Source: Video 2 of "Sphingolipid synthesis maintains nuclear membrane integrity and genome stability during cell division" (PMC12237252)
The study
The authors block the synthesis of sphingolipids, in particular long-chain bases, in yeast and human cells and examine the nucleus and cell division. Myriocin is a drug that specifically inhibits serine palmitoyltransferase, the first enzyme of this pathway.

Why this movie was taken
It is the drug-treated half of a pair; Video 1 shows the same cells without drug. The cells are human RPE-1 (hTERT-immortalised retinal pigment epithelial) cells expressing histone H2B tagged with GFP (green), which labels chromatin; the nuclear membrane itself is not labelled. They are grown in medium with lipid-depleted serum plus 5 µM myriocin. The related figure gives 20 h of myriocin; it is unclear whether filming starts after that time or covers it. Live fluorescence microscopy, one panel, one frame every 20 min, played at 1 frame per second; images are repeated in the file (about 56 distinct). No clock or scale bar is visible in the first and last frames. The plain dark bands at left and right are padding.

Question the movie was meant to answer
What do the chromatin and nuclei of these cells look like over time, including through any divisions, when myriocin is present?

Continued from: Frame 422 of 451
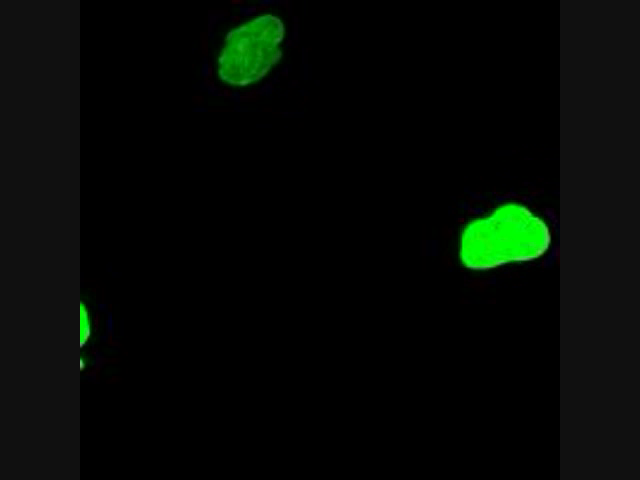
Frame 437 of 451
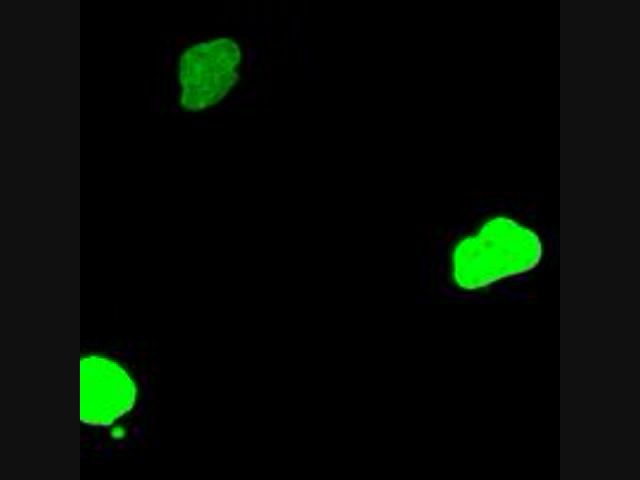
The third cell carries a probable micronucleus: the spot beside its nucleus is now wholly in view as a round H2B-GFP body about a fifth as wide, with a dip in signal between them. The dip does not reach background, so blur or a thin chromatin link could fill it, and a body still joined as a bud remains possible. Both bodies move together over 20 min, so they probably share one cytoplasm. A lagging chromosome wrapped in its own envelope, or a bud pinched from the nucleus, could produce it. The nucleus points a small corner toward it, which hints at budding. Its origin went unseen, so it cannot be ascribed to myriocin.

The lobed daughter, still in interphase, moves about half a nuclear length and shifts its folds again: one flank regains a broad shoulder and a shallow hollow, while the opposite notch persists. The bright neighbour turns slightly and deepens the notch between its lobes, and its dim spots, probably nucleoli, show more clearly, further supporting interphase.

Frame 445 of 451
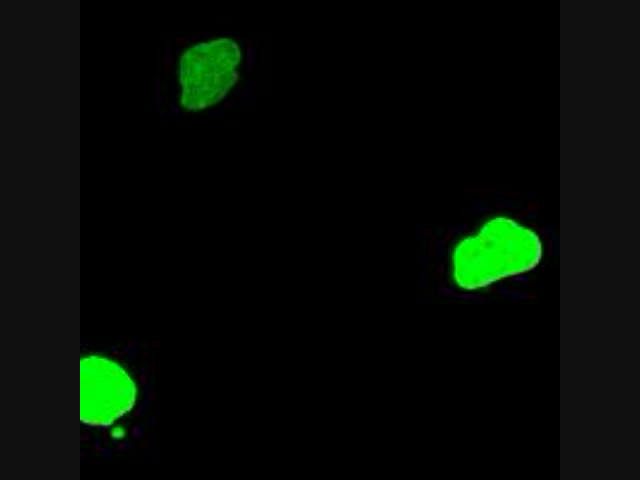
The three cells show no change in nuclear shape, position or H2B-GFP pattern here. This is the same time point repeated in the file, so it does not show that the folds or the probable micronucleus are stable.

The movie therefore leaves all visible nuclei in interphase. The daughter from the recorded division keeps a notch and a shallow hollow about 2 h 40 min after chromosome segregation, the bright neighbour is lobed, and the third cell has a round chromatin body beside its nucleus. Together they fit nuclei whose envelope is slack or poorly supported, which sphingolipid shortage under myriocin could cause. But the mother's nucleus also dented and recovered, and the smooth sister rounded out before leaving view, so the deformity is neither uniform nor fixed. In the untreated companion movie both daughters of one division round out in the 20 min step after telophase, although one later grows a blunt bulge. With one division on each side and the envelope unlabelled, the drug's role stays unproven.

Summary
(Times are from the start of filming, at 20 min per new image; the file holds 31 distinct images, so about 10 h.)

The envelope and lamina shape the interphase nucleus against cytoskeletal forces, and mitosis requires this container to be dismantled and rebuilt. The followed RPE-1 cell stayed in interphase for over 6 h. Its nucleus rotated, dented to a kidney shape at 2.7 h, recovered, compacted and creased by 5.0 h, then spread smooth by 5.7 to 6.3 h. This fits a deformable envelope under changing cytoskeletal load.

Chromatin condensed in prophase by 6.7 h. A chromosome plate followed at 7.0 h, and sister sets were apart by 7.3 h without a visible bridge or lagging chromosome. Chromatin decondensed by 7.7 h. One daughter became a smooth oval by 8.0 h and migrated away. The other inherited a telophase cleft and shifted among lobes, notches and infoldings until the end, at 10 h. A bright lobed neighbour and a third cell with a probable micronucleus arrived from outside the field.

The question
The movie answers this partly. With myriocin present, interphase chromatin looks normally decondensed, and nuclei range from smooth ovals (frames 1, 257) to dented or lobed forms (107, 212, 445). The one division followed condensed and separated its chromosomes without a visible error or a long delay (287 to 317), so the drug did not block segregation here. Nuclear shape diverged afterwards: one daughter rounded out, while its sister stayed misshapen for the remaining 2.3 h (332 to 445). In untreated Video 1, both daughters of one division were smooth in the first image after telophase; one later carried a blunt bulge, but neither showed multiple lobes and infoldings over about 3 h. That contrast fits poorer nuclear reshaping under myriocin. The lobed neighbour and probable micronucleus (437, 445) add abnormal forms of unseen origin. One division per condition, an unlabelled envelope and unclear drug timing cannot establish cause.

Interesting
1. The mother's nucleus dented repeatedly on one flank, and its prophase dent formed on or near it. A centrosome, an actin bundle or a weak lamina patch could mark the site. I am fairly sure of the recurrence, but unsure of the cause. Image centrosomes, actin and lamin together, then depolymerise microtubules or actin separately.

2. The sisters recovered differently despite the same drug exposure, and the misshapen one began with a pole-side cleft. A cleft alone is not enough: in Video 1 untreated telophase masses were also notched, yet rounded out within one 20 min step. Myriocin may therefore impair the opening of a cleft rather than create it. Confidence is low to moderate, from one pair each. Score telophase clefts against shape hours later in many treated and untreated pairs, with envelope and lamin labels, and test rescue by added long-chain bases.

3. The third cell's nucleus points a small corner toward its probable micronucleus, suggesting interphase budding rather than a lagging chromosome. The signal between them does not fall to background, so a remaining link is possible. The budding idea is a guess. Film its formation in three dimensions with envelope and centromere markers.

